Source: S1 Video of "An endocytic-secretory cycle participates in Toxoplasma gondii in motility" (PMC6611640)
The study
The authors study gliding motility of extracellular tachyzoites of the parasite Toxoplasma gondii. They follow fluorescent beads attached to the parasite surface and test how drugs or mutants affecting the acto-myosin system, secretion or endocytosis alter bead behaviour and gliding.

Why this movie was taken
It is the untreated wild-type example of the live bead assay. Parasites on poly-L-lysine-coated dishes were given 40-nm fluorescent latex beads and kept on ice so that beads could bind. The medium was then exchanged for ice-cold buffer without beads and the dish was moved straight to the microscope; the assay relies on a shift from 4 to 37 °C. Single greyscale panel, taken to be bead fluorescence (white); no separate parasite marker is described. Wide-field DeltaVision Core, 60× objective, 1 frame per second; printed clock 00:00 to 00:24, read as min:s. A white scale bar is shown; its length in the video is not stated. Neither the parasite poles nor the number of parasites is labelled.

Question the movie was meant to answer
How is the bead signal distributed over the parasite surface, and does this distribution change with time?

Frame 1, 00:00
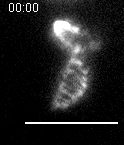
Toxoplasma tachyzoites are crescent-shaped cells whose plasma membrane overlies a flattened inner membrane complex. Between these layers, myosin A acts on short actin filaments. In the standard model, micronemes release adhesins at the apical tip, and the motor drives them rearward, pushing an attached parasite forward. Membrane added by secretion and retrieved by endocytosis could also create a rearward surface flow. Beads bound to the outside report whether the surface moves: cold should hold both motor and membrane traffic nearly still, and warming should release them.

The signal outlines what are probably two parasites touching or overlapping at a narrow junction, and they start in different states. The lower one still carries beads around most of its periphery, in a patchy rim around a dimmer centre, as expected for surface binding; single 40-nm beads cannot be resolved, so the patches probably hold several. The upper one already has an intense cap at one end and only weak signal along the rest of its body. It may have begun moving beads to that pole during transfer from ice, though uneven binding or a bead clump could look the same in one frame. In other work such caps form posteriorly, but neither pole is identified here.

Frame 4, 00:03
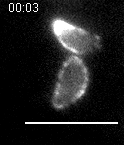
Both parasites stay in place, and most of the change is a jump in focus within the first second, from the upper surface to nearer mid-cell, so it should not be read as bead transport. At this level the beads line each cell's edge around a dimmer interior, as expected if most are still on the plasma membrane. The two outlines now look like separate cells that touch.

The upper parasite keeps its intense cap in all frames, making a passing focus artefact unlikely. It also has a bead-rich flank beside its neighbour, so its body is less bare than I first described. Once focus settles, that flank thins and the few spots at the pole opposite the cap fade. This could be beads draining capward, but no patch can be followed into the cap, and slight focus drift could do the same. The lower parasite keeps a nearly complete rim with one persistent patch, so its surface shows no clear net flow yet, perhaps because its transport has not started.

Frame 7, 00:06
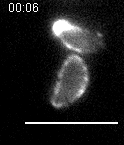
The upper parasite's body has begun to swing away from its neighbour, pivoting on its bead-rich pole. The spot at the opposite end turns about 5° around the cap, mostly in the last two seconds, and the flank patches beside the neighbour turn the same way, while the cap stays in place and rounds up. Both also creep 0.1–0.2 µm farther from the cap, a much smaller movement than the swing. This could be an early motile movement with the capped pole held on the poly-lysine, but a slight roll or tilt would also shift the outline.

The flank beside the cap dims, leaving a gap between the cap and the remaining patches. Beads there may have joined the cap, but the visible patches do not move into it, so my suggestion that this flank was draining capward is weakened. Transport may differ along the surface, or rolling may hide it. The saturated cap cannot show whether it gained beads.

The lower parasite keeps its patchy rim and stable bright patch, with no evident polarised transport yet, so even touching parasites are not behaving in step.

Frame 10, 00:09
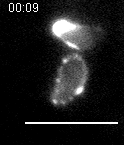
The lower parasite has begun rearranging its beads, so its surface no longer looks static. Its rim gives way to a fainter line with discrete foci, while the flank patch first brightens along a stretch of membrane, then shortens from the end nearer the neighbour into one intense spot, fastest in the last second. Beads are probably being gathered along that flank, by actomyosin acting on bound adhesins or by flowing membrane. Other foci appear on the opposite flank and near both poles, so this is local clustering, not yet one polar cap.

The whole lower cell also shifts about 0.2–0.3 µm toward its neighbour: both its ends move the same way while the neighbour's cap stays fixed. This could be a slight motile push as surface transport starts, or the cell may simply be following the neighbour's body as that turns. A small roll or focus change could still sharpen some spots and dim the rim.

The upper parasite's body swings a further 8° or so away from its neighbour around the stationary cap, and its far end fades, as a pivot with some tilt would produce. Its cap spreads along the far flank, perhaps through arriving beads, while the near-flank streak shortens and brightens but remains separate from the cap.

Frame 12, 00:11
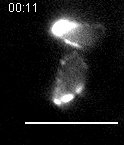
The lower parasite now moves its beads toward the pole away from its neighbour, so the local clustering I described was probably an early stage of capping. The main flank patch shifts only slightly in the first second. In the next, a saturated patch appears about a quarter of a cell length poleward, while a dimmer patch stays near or just upstream of the old site, either left behind or newly drawn in. The spot at that pole brightens, foci on the opposite flank shift poleward and merge into haze, and the signal over the cell body fades first at the neighbour-facing end, as expected if the surface is swept toward the pole. One focus there lags, suggesting uneven coupling. Tilt could add to the fading but would not easily relocate the bright patch.

Taking the bar as 10 µm, which fits the paper's labelled companion movie, that step is about 1.3 µm/s. This is within gliding speeds and slower than actin moving directionally in live tachyzoites (mean 4.8 µm/s [PMC11631758]). Actomyosin could therefore pull bound adhesins, but speed does not identify the motor: beads still cap in parasites lacking actin or myosin A [PMC5242020]. The receiving pole is probably posterior, where such caps form in other work. The cell makes no further net movement.

The upper parasite keeps its cap while its body goes on pivoting; the brightest part of its near-flank streak shifts about 0.4 µm capward but remains separate.

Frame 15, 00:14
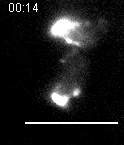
The lower parasite has now built a true polar cap. In the first second the large patch beside the pole merges with the polar spot, leaving only a faint remnant, a step again near 1 µm/s. The cap then broadens across the pole over the next two seconds. This suits surface-bound beads being carried rearward and held where transport ends, though saturation hides how many are added.

The rest of the surface empties in order: the fading edge that began at the neighbour-facing end crosses the middle of the cell and nears the cap by about 14 s, advancing at roughly 0.6 µm/s. A sweep ending in the growing cap suits bead transport better than a tilt alone.

The next flank patch first condenses into a compact bright spot and edges poleward, then slows and dims without joining the cap. It may have given up some beads to the cap's near edge. The weak focus near the neighbour does not advance, so coupling to the transport machinery probably differs between bead clusters.

The upper parasite's swing slows and stops, while its near-flank streak concentrates at its capward end, reviving the possibility of drainage toward the cap. Neither cell glides away.

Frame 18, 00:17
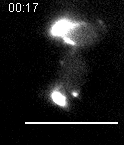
The lower parasite is now consolidating its cap while clearing the last beads beside it, and those stragglers move unevenly. In the first second its cap narrows, and the neighbouring flank signal separates into two foci, one next to the cap and one near the original site. A second later the nearer focus is gone, probably merged into the cap, although it could be a lobe the cap left behind and then recovered. The remaining flank focus sharpens and brightens but creeps only slightly poleward. It may be weakly coupled to whatever moves the beads or held near the boundary of the capped zone; refocusing could explain its brightening.

The weak focus near the neighbour, stalled until now, starts poleward in the last second, by about 0.2 µm.

In the upper parasite, the near-flank streak pulls its far end in by about 0.3 µm and intensifies against the cap, strengthening the case for capward drainage. A faint focus emerges at the opposite pole, so clearance is incomplete. The body has stopped swinging, and both cells remain in place.

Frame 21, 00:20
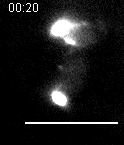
The lower parasite now brings its last bright flank beads into the polar cap, so their hold near the capped zone was temporary. The focus barely moves in the first second, though it dims and shows a faint extension toward the cap. It advances about 0.3 µm in the next, then disappears in the last as the cap widens on that side. Fusion therefore explains the loss better than detachment or defocus. This stop-then-go movement suggests that the beads' hold on whatever carries them is intermittent; adhesins engaging and releasing actomyosin, or membrane flowing past a local tether, could each do it.

The weak focus near the neighbour keeps moving poleward at a steady rate of nearly 0.2 µm/s, several times slower than the earlier patches, so coupling differs within one cell.

The upper parasite's far-pole focus fades, perhaps through a focus shift, and its far-flank extension of the cap thins into faint spots. Its near-flank streak does not advance, so capward drainage gains no further support. Neither parasite glides.

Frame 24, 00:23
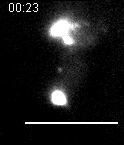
The upper parasite now draws beads from both flanks toward its cap. The near-flank streak, which had stalled, joins the cap through a bright neck by the second second, and its far end pulls in by about 0.2 µm. The far-flank extension first brightens beside the cap, then dims and shortens in the last two seconds. Inward movement on both sides restores the support for capward drainage I withheld last time, and a simple sideways roll explains it less well, although tilt could still contribute.

In the lower parasite, the weak focus slows: it moves about 0.1 µm in each of the first two seconds, then stops, still well short of the cap. Its beads may be losing contact with the transport machinery, or the flow beneath them may be running down. The cap becomes rounder, perhaps as recently arrived beads settle into it.

Both surfaces are now strongly polarised, yet neither parasite glides. Bead transport can therefore proceed without sustained displacement here, but the movie cannot separate actomyosin pulling from membrane flow.

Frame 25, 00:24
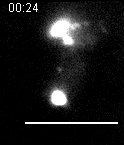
Both parasites hold their polarised bead distribution through this last second, with no further resolvable transport. In the upper cell the near-flank lobe stays joined to the cap without shortening, and the far-flank extension persists with a faint spot beyond it, so the shortening on that side has not continued. A weak streak also shows again at the opposite pole, so clearance is incomplete. The lower cell's cap is unchanged, and its weak focus dims and remains stalled.

Over the whole movie, the lower parasite went from a peripheral rim to one polar cap: most of its surface cleared toward that pole between about 9 and 14 s, and the last bright stragglers followed by 20 s. The upper started capped and gathered flank beads less completely. The caps probably persist because beads are held where rearward transport ends, but surface retention and uptake look alike here. The upper cell only pivoted on its capped pole and the lower shifted by a few tenths of a micrometre, so capping did not require sustained gliding.

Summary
Toxoplasma tachyzoites move surface-bound material toward one pole, in other work the posterior. In the standard model, myosin A and short actin filaments beneath the plasma membrane pull secreted adhesins rearward; membrane flow driven by secretion and endocytosis could also contribute. Here, what are probably two touching parasites carry beads that report this movement. At 00:00 the upper cell already has a dense polar cap, whereas the lower keeps a patchy peripheral rim until about 00:06. By about 00:09 the lower cell gathers beads into foci and shifts some 0.3 µm toward its neighbour. Its surface then clears from the neighbour-facing end toward the other pole at roughly 0.6 µm/s; by 00:14 a cap has formed, and by 00:20 the last bright flank focus has joined it. The upper cell pivots about 25° on its capped pole between about 00:04 and 00:14, and its near-flank beads condense and join the cap by about 00:22. Both stay polarised to 00:24, and neither glides away. The frames do not separate motor pulling from membrane flow; in earlier work beads still capped in parasites lacking actin or myosin A, or treated with cytochalasin D [PMC5242020].

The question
The movie answers this clearly for the lower parasite and partly for the upper one. In the lower cell, beads begin around the periphery (00:00 and 00:06, after a focus change), concentrate mainly at one pole by 00:14, and occupy a compact cap with almost nothing left elsewhere at 00:20 and 00:24. Tilt or focus may add to the rim's fading, but cannot easily explain patches moving into the cap or clearing that runs in order along the cell. The upper cell is polarised from the first frame, so its cap formation was missed; later frames show only further, incomplete gathering. Unlabelled poles leave "posterior" an inference, supported by the paper's companion movie, in which a gliding parasite carries its bead mass at the trailing end. Saturation and wide-field blur prevent counting beads or distinguishing surface retention from uptake.

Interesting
The lower parasite moves beads at very different speeds: bright patches jump at roughly 1 µm/s, while a weak focus on the opposite flank stays put until about 00:16, creeps at nearly 0.2 µm/s to about 00:21, then slows and stalls short of the cap (bar taken as 10 µm). Bead clusters may couple differently to the transport machinery, or the flanks may differ. I am fairly sure of the contrast, not its cause. Tracking sparse beads with an apical marker, with and without actin inhibition, would test this.

The lower cell's rim condenses into foci before the cap forms. Beads may cross-link adhesins and so help engage transport. This is tentative, since focus could sharpen spots; comparing monovalent and multivalent probes in fast 3D imaging would help.

Touching parasites cap out of step, without gliding. Differences in microneme secretion might set the onset, and poor coupling to the substrate might prevent displacement. The asynchrony is clear, its cause a guess. Imaging calcium and beads together from a controlled warming, on different substrates, would test both.

